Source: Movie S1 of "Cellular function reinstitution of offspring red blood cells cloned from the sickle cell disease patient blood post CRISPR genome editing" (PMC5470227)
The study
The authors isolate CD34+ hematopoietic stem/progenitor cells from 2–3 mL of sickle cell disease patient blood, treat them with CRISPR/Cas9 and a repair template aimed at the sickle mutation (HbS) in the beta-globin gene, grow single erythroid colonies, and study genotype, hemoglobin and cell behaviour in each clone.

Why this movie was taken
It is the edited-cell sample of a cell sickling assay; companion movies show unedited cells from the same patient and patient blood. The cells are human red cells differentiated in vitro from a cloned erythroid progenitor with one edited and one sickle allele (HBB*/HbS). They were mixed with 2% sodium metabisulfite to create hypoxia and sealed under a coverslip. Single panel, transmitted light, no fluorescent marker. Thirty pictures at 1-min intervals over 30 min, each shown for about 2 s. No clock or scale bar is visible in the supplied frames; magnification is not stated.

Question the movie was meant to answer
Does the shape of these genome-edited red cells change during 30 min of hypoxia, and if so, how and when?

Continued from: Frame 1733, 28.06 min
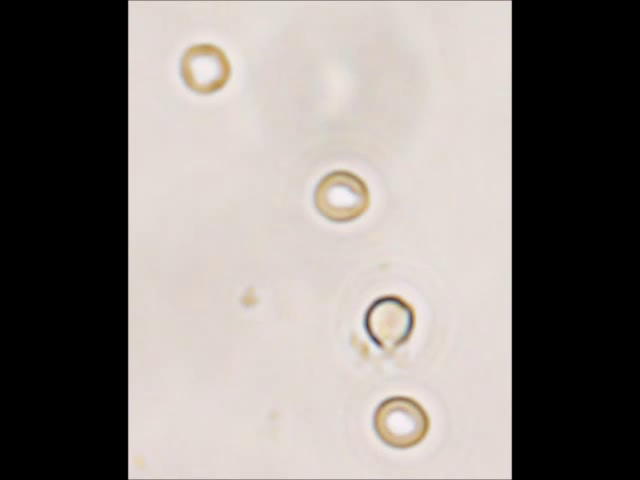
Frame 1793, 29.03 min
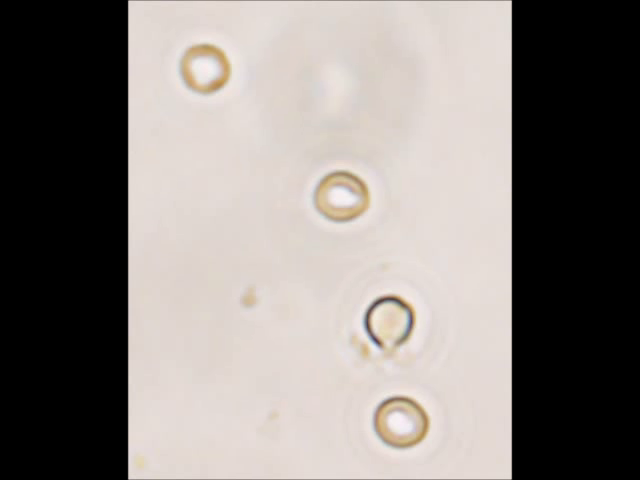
The middle edited red cell flattens between about 28.1 and 29.0 minutes: its outline shrinks slightly across its short axis, to about 0.92 of its long axis, while its narrowed pale centre and dark inner contour persist. The upper cell keeps its angular centre and a rim with dark patches, and the lower cell remains a smooth disc. None has sickled, but the cells are not quite as they began.

These changes are slight beside true sickling. In the companion movie, two of three unedited cells from the same patient reached short-to-long axis ratios of about 0.4 and 0.7, with deep notches or points, within two minutes. The simplest reading is that hemoglobin from the edited allele keeps deoxygenated HbS too dilute, and probably too often paired in hybrids, to form membrane-bending polymer in this time. The third unedited cell also stayed round for 30 minutes, however, so three edited cells give only modest support. Fetal hemoglobin, good hydration or leftover oxygen could contribute.

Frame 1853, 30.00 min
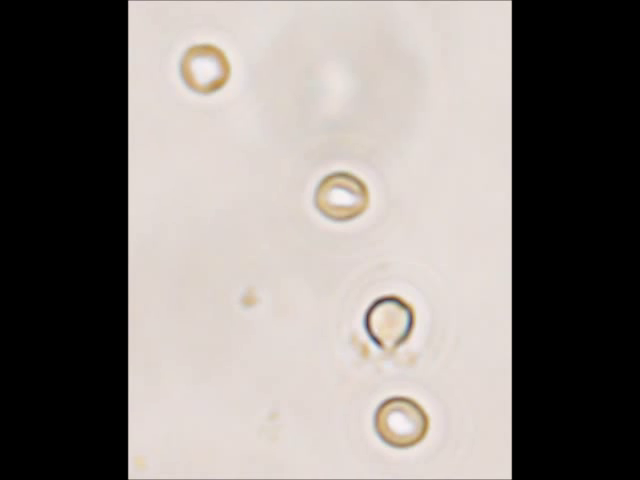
The edited red cells end the half hour unsickled, but the middle cell's dimple closes into a slit. Between the last two pictures, just after 29 minutes, its pale centre loses about 15% of its area and becomes half as wide as it is long, and its outline flattens to about 0.90 of its length, from about 0.96 at 24 minutes. The upper cell keeps its angular centre and patchy rim.

The middle cell changes far more than its neighbours and the nearby debris does not sharpen, so real tilt, folding or cupping of its membrane is likelier than refocusing. In other work, deeply cupped red cells have mouth-like slit centres and arise reversibly without HbS fibres, for example at low pH [PMC6474605]. A little polymer in this one cell cannot be excluded, since its outline is changing, but there is no point or crescent. A small granule also appears on the other side of the refractile body's gap.

The hemoglobin mixture therefore bent no cell into a sickle here, at an oxygen level the movie never measures.

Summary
These red cells carry concentrated hemoglobin inside a flexible membrane and spectrin skeleton. When HbS loses oxygen it can assemble into stiff fibres that deform the cell, after a delay that depends steeply on its concentration. The clone is reported to make equal amounts of non-sickle and sickle β-globin, so HbS should be diluted and partly tied up in hybrids that polymerize poorly.

At 0 min, three cells were smooth, pale-centred discs. None formed a point or crescent or visibly lysed in 30 min. From about 8 to 20 min all three narrowed by roughly 3–4% in diameter as their rims deepened, then largely recovered by 24 min; the cause is open, either mild reshaping or focus. From about 23 min the upper cell's centre became angular and its rim uneven, and from about 25 min the middle cell's dimple folded, ending as a slit in an outline flattened to about 0.90 of its length. Five pictures repeat the one before (near 10.7, 12.6, 14.6, 16.5 and 26.2 min), so those gaps are about two minutes. Hemoglobin stayed soluble or formed too little polymer to sickle a cell, at an unmeasured oxygen level.

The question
None of the three identifiable edited red cells sickled during 30 min of metabisulfite treatment, as the frames at 0, 9.72, 19.31, 24.17 and 30.00 min show. Shape did change modestly late, in the upper cell from about 23 min and the middle cell from about 25 min.

In the companion movies, two of three unedited cells from the same patient sickled within about two minutes, and about half of the cells in patient blood sickled, most of them as early. This makes the edit a likely cause of the difference, but only weakly proven: one unedited cell also stayed round for 30 min, and with the 53% sickling reported for other cultured sickle-patient cells [PMC3832362], three unsickled cells could arise by chance about once in ten. Fetal hemoglobin, hydration, temperature and oxygen removal are not measured.

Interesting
The middle cell's dimple becomes slit-like and its outline flattens while the lower cell stays a disc. I am fairly confident that this is real reshaping, but unsure whether it is cupping, tilt or early polymer. Birefringence imaging and reoxygenation could test it: polymer should dissolve with oxygen.

The upper cell develops an angular centre and a patchy rim while its edge stays round. Early rim undulation or a little polymer could do this; I am fairly confident of the change, less so of its cause. Focus stacks would show whether the membrane is bent.

All three discs narrow and recover together, yet the neighbouring refractile body keeps its contrast. A shared response to the medium or a focus effect both fit; confidence is low. Volume measurements by phase imaging would decide.

The refractile body slowly tapers toward its gap and nearby granules fade or shift. It could be a damaged cell, a ghost or a bubble; confidence is low. Membrane (glycophorin A) and hemoglobin staining would identify it.

